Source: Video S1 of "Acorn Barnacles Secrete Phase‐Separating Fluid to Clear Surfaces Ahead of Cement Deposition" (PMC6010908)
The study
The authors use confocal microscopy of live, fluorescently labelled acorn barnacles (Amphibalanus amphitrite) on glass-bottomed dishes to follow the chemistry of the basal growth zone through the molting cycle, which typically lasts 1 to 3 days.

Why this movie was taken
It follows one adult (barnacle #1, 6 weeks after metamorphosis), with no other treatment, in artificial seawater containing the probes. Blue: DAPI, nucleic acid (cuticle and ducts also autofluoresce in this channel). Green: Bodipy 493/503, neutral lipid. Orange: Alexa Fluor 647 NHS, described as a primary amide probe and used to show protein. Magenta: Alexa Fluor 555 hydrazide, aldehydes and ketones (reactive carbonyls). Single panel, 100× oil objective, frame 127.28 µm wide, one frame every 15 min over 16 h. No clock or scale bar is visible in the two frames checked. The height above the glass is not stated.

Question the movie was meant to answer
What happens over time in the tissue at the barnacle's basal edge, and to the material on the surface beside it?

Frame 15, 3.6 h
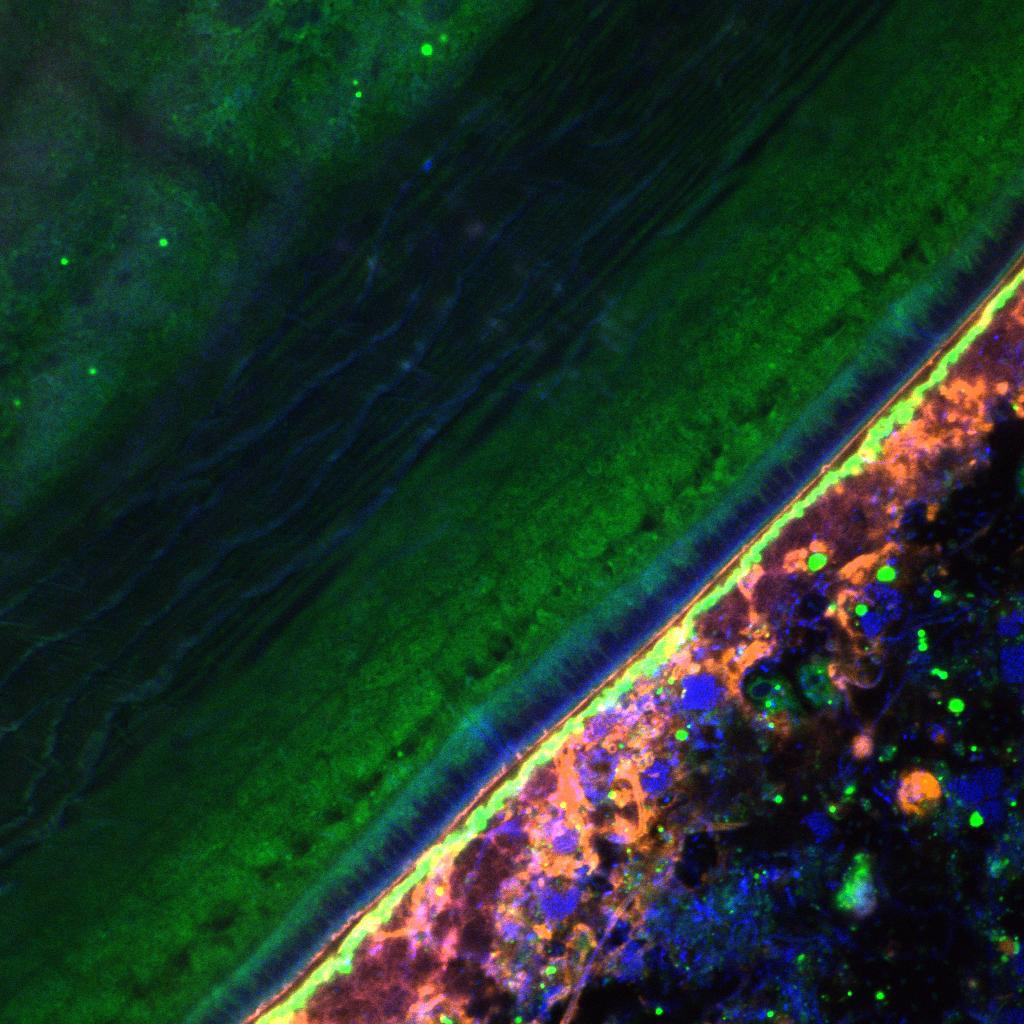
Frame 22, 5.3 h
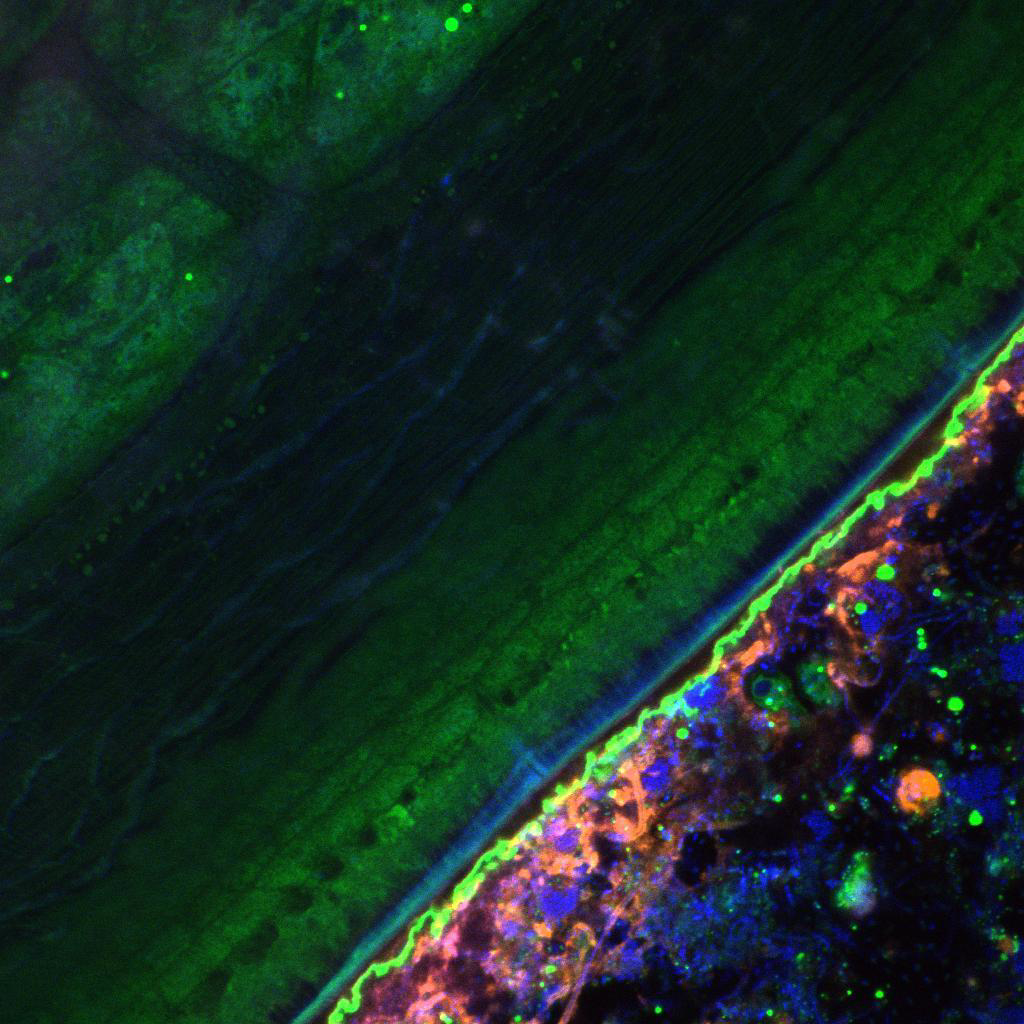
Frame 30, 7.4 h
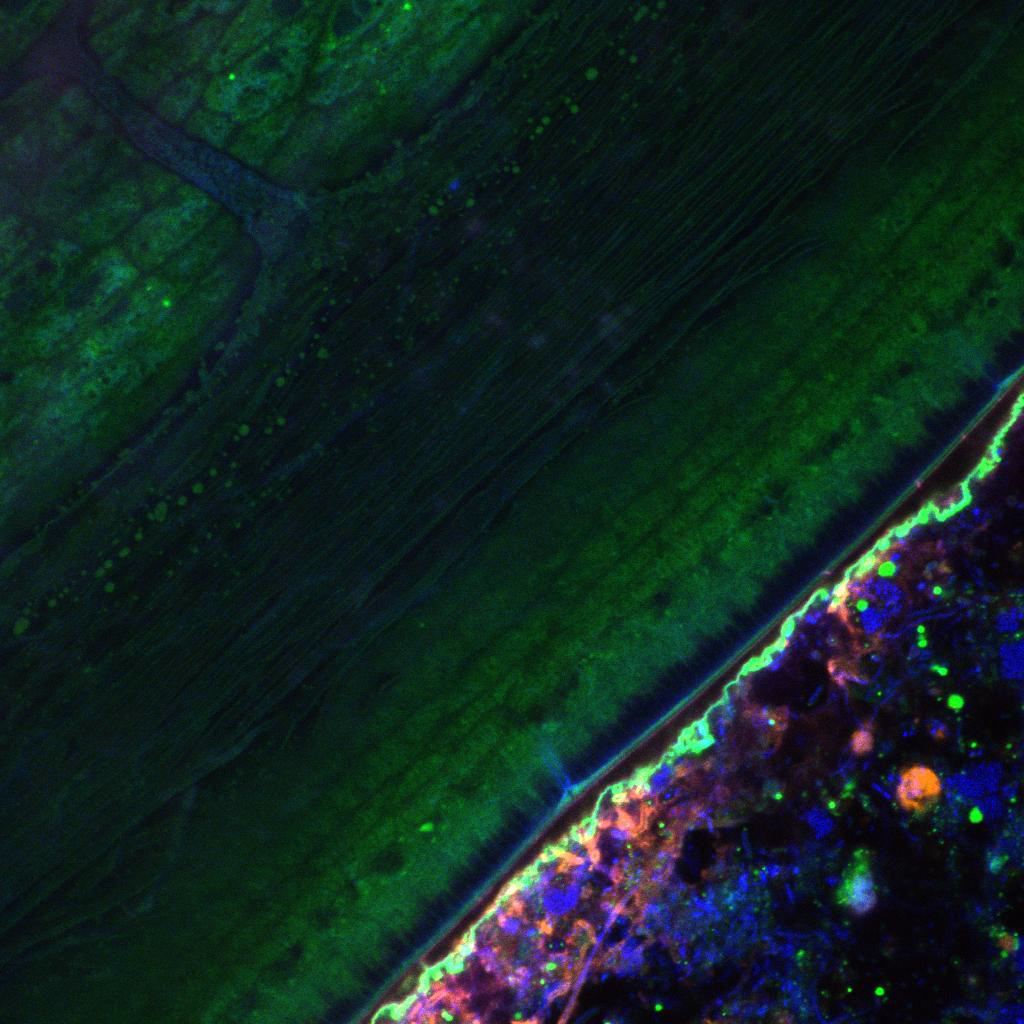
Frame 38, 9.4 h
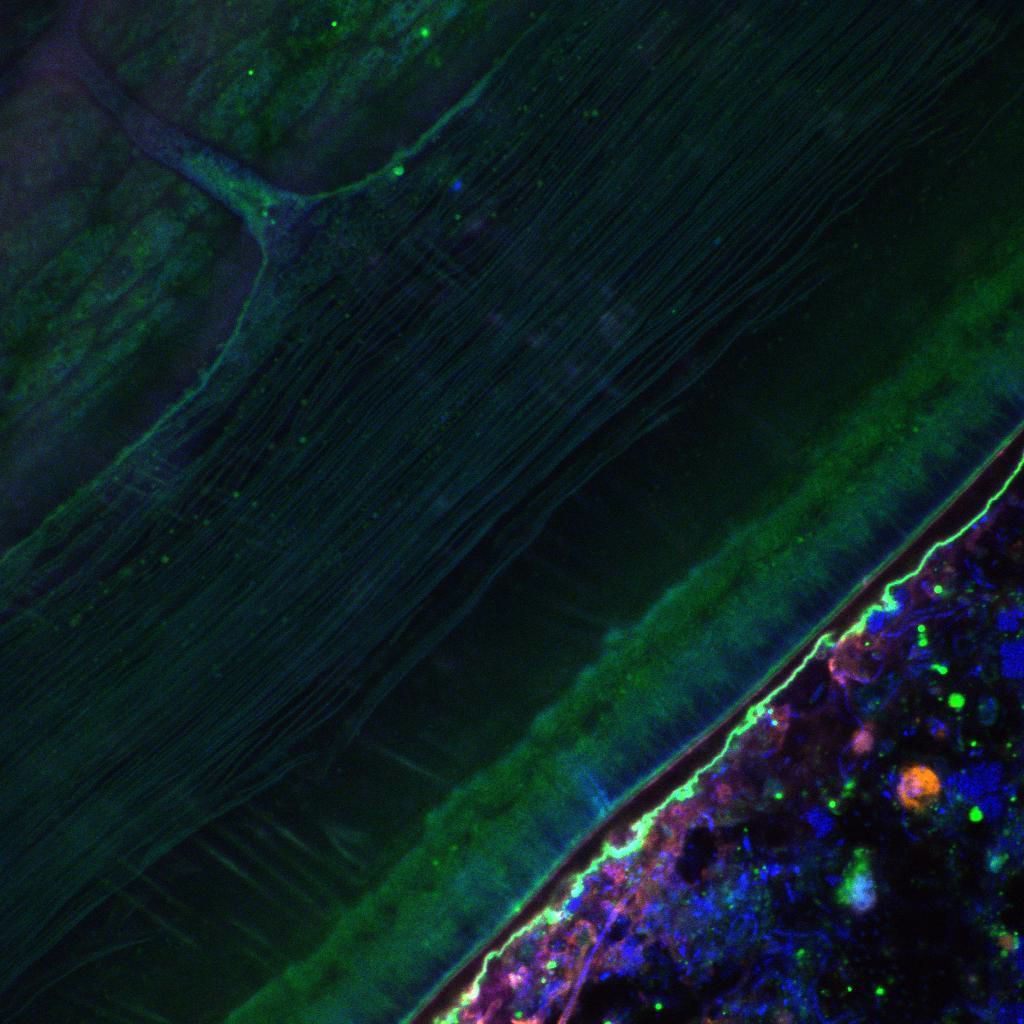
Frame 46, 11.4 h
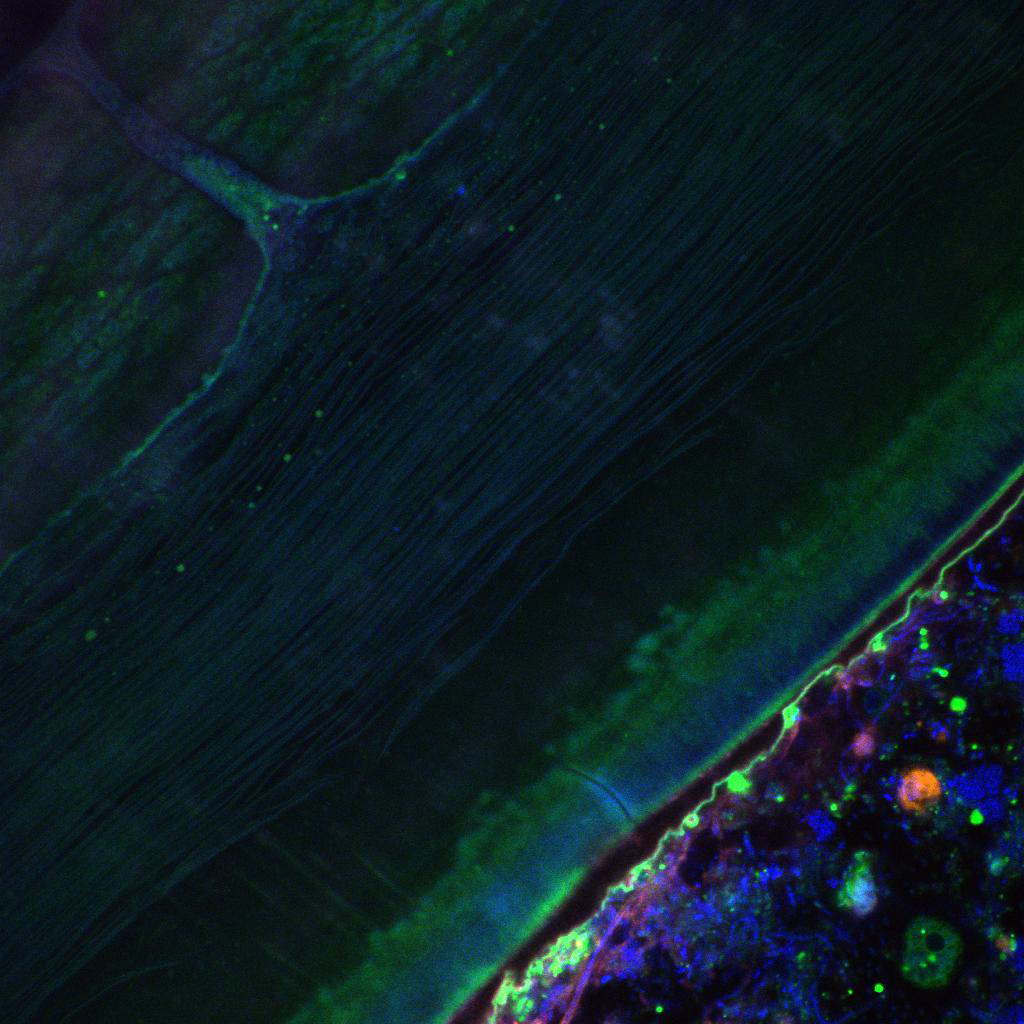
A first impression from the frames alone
A mobile lipid phase runs ahead of the growing margin and takes over the ground before tissue arrives. Seen: from about 2.8-3.6 h a continuous Bodipy-rich layer becomes distinct outside the protein- and carbonyl-bearing strand. It then stays at the leading position to 16 h, meeting surface droplets, surrounding clumps, thinning and being replenished. Droplets farther out barely change, so this is not a general rise in staining. Established: cyprid adhesive has a lipid phase that helps displace water. Inference: the adult secretes a hydrophobic fluid that wets and clears the surface before cement. Swept-up surface lipid could supply part of it, because the source is never seen.

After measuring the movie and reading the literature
Barnacle pushes a lipid front before its edge
In this movie a growing barnacle keeps a thin oily front just ahead of its basal edge for 16 hours, and similar fronts, less constant, are seen in three other animals; this is the headline result of the paper the movie comes from.

What could not be tested comes first: no movie has lipid-free glass or a labelled surface lipid, so where the front's lipid comes from is inferred.

As the base of an acorn barnacle widens, its soft edge pushes over ground occupied by biofilm and old deposits. The first reader saw a lipid layer take the lead at about 3 h and hold it to the end.

The front is real here. A narrow Bodipy ridge lies outside the margin in 64 of 64 frames and travels 31 um, in this movie and in a lower plane of the same animal, within 1 um of each other. Drift is about 1 um at most. The ridge narrows, clumps and smooths out again.

The stated onset is wrong. A saturated lipid line is present in the first frame, already parted from the cuticle in the lower plane. Between 2.8 and 4.8 h the red signal on it halves, so white turns green; the margin meanwhile speeds up from 0.7 to about 3 um/h.

Similar fronts appear in 5 of 5 other movies opened, four animals in all, but not always. The line dims in S3 and S2, and at the biofilm border in S7 it is absent before the burst and patchy after it.

The source: this movie cannot say, because the ground overrun held more green than the front. Two movies with lipid-poor ground, 2 of 2, favour the animal. In S7 lipid spreads from the margin over a dark gap within an hour, bright green rising almost tenfold while the biofilm stays dark, although sharpness also fell about a fifth, so a height change takes part. In S2 the margin brightens beside dark glass and dimming tissue.

This is the source paper's main result. Title and abstract state it, the text cites Videos S1-S5 for it, Fig. 2h-i points to it in this animal, and Fig. 4c-g adds oxidants, side views and Raman. The reader's idea of a fluid that clears the surface before cement is the published one; hydrophobic wetting is untested. Larval glue with lipid outside protein is also known.

What is left is small: in one animal the front predates the ecdysis marked at 8 h, whereas the text says the fluid is also secreted after ecdysis. Barnacle #2, where the line builds up during the movie, does not support a general rule. Score low.

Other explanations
1. Swept-up surface lipid supplies the front. Not excluded in S1: green ahead in frame 1 that is later overrun sums to 10,779 units per pixel length against a front stock of 1,527-3,500. S2 and S7 are against it as the main source. About 7% as main source, about 50% as a contributor in S1.
2. Display effect. Supported for the ONSET only: green is saturated from frame 1 and fading red unmasks it. It does not make a moving front.
3. Focus change. Contributes to the apparent parting from the cuticle at 3.6 h (S3 shows the gap at 0 h), probably to S3's dimming, and perhaps to the S7 burst. It cannot give 31 um of travel in two planes.
4. Optical edge or dye build-up on the cuticle. Against: a dark band parts the line from the cuticle and the line breaks into clumps and loops. About 1%.
5. Lipid left from the previous moult cycle, then pushed: inference for what is present at 0 h, about 8 h before the ecdysis labelled in Fig. 2 (about 50%). Still from the animal.

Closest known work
PMC6010908 (opened, source): same animal, movie and conclusion, plus ROS, Raman and z-views. Left over: only timing and speed measured here.
PMC6969031 (opened in passages): cyprid plaques have a protein core and lipid-rich outer layer, citing Gohad 2014; same lipid-outside arrangement, but larval and not a moving adult margin. Gohad 2014 itself was not opened.
PMC8493200 (opened in passages): moving turtle barnacles; no lipid front in the passages returned.
PMC4619306, PMC11293433 (not opened; search openings only): adult cement expression by moult stage and plate proteomes; no lipid front mentioned there.

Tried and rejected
General rise in Bodipy; drift or repeated frames; edge glow. Lipid budget for the source in S1: inconclusive, ridge clipped and much green ahead. Dark-band width: mixed, caught the cuticle in main, not used. S2 tracking before frame 9 locked onto tissue. S5 automatic detection after frame 21 may have caught cuticle or tissue and is not counted. The S3 table after frame 32 was cut off; a check covers it and shows dimming.

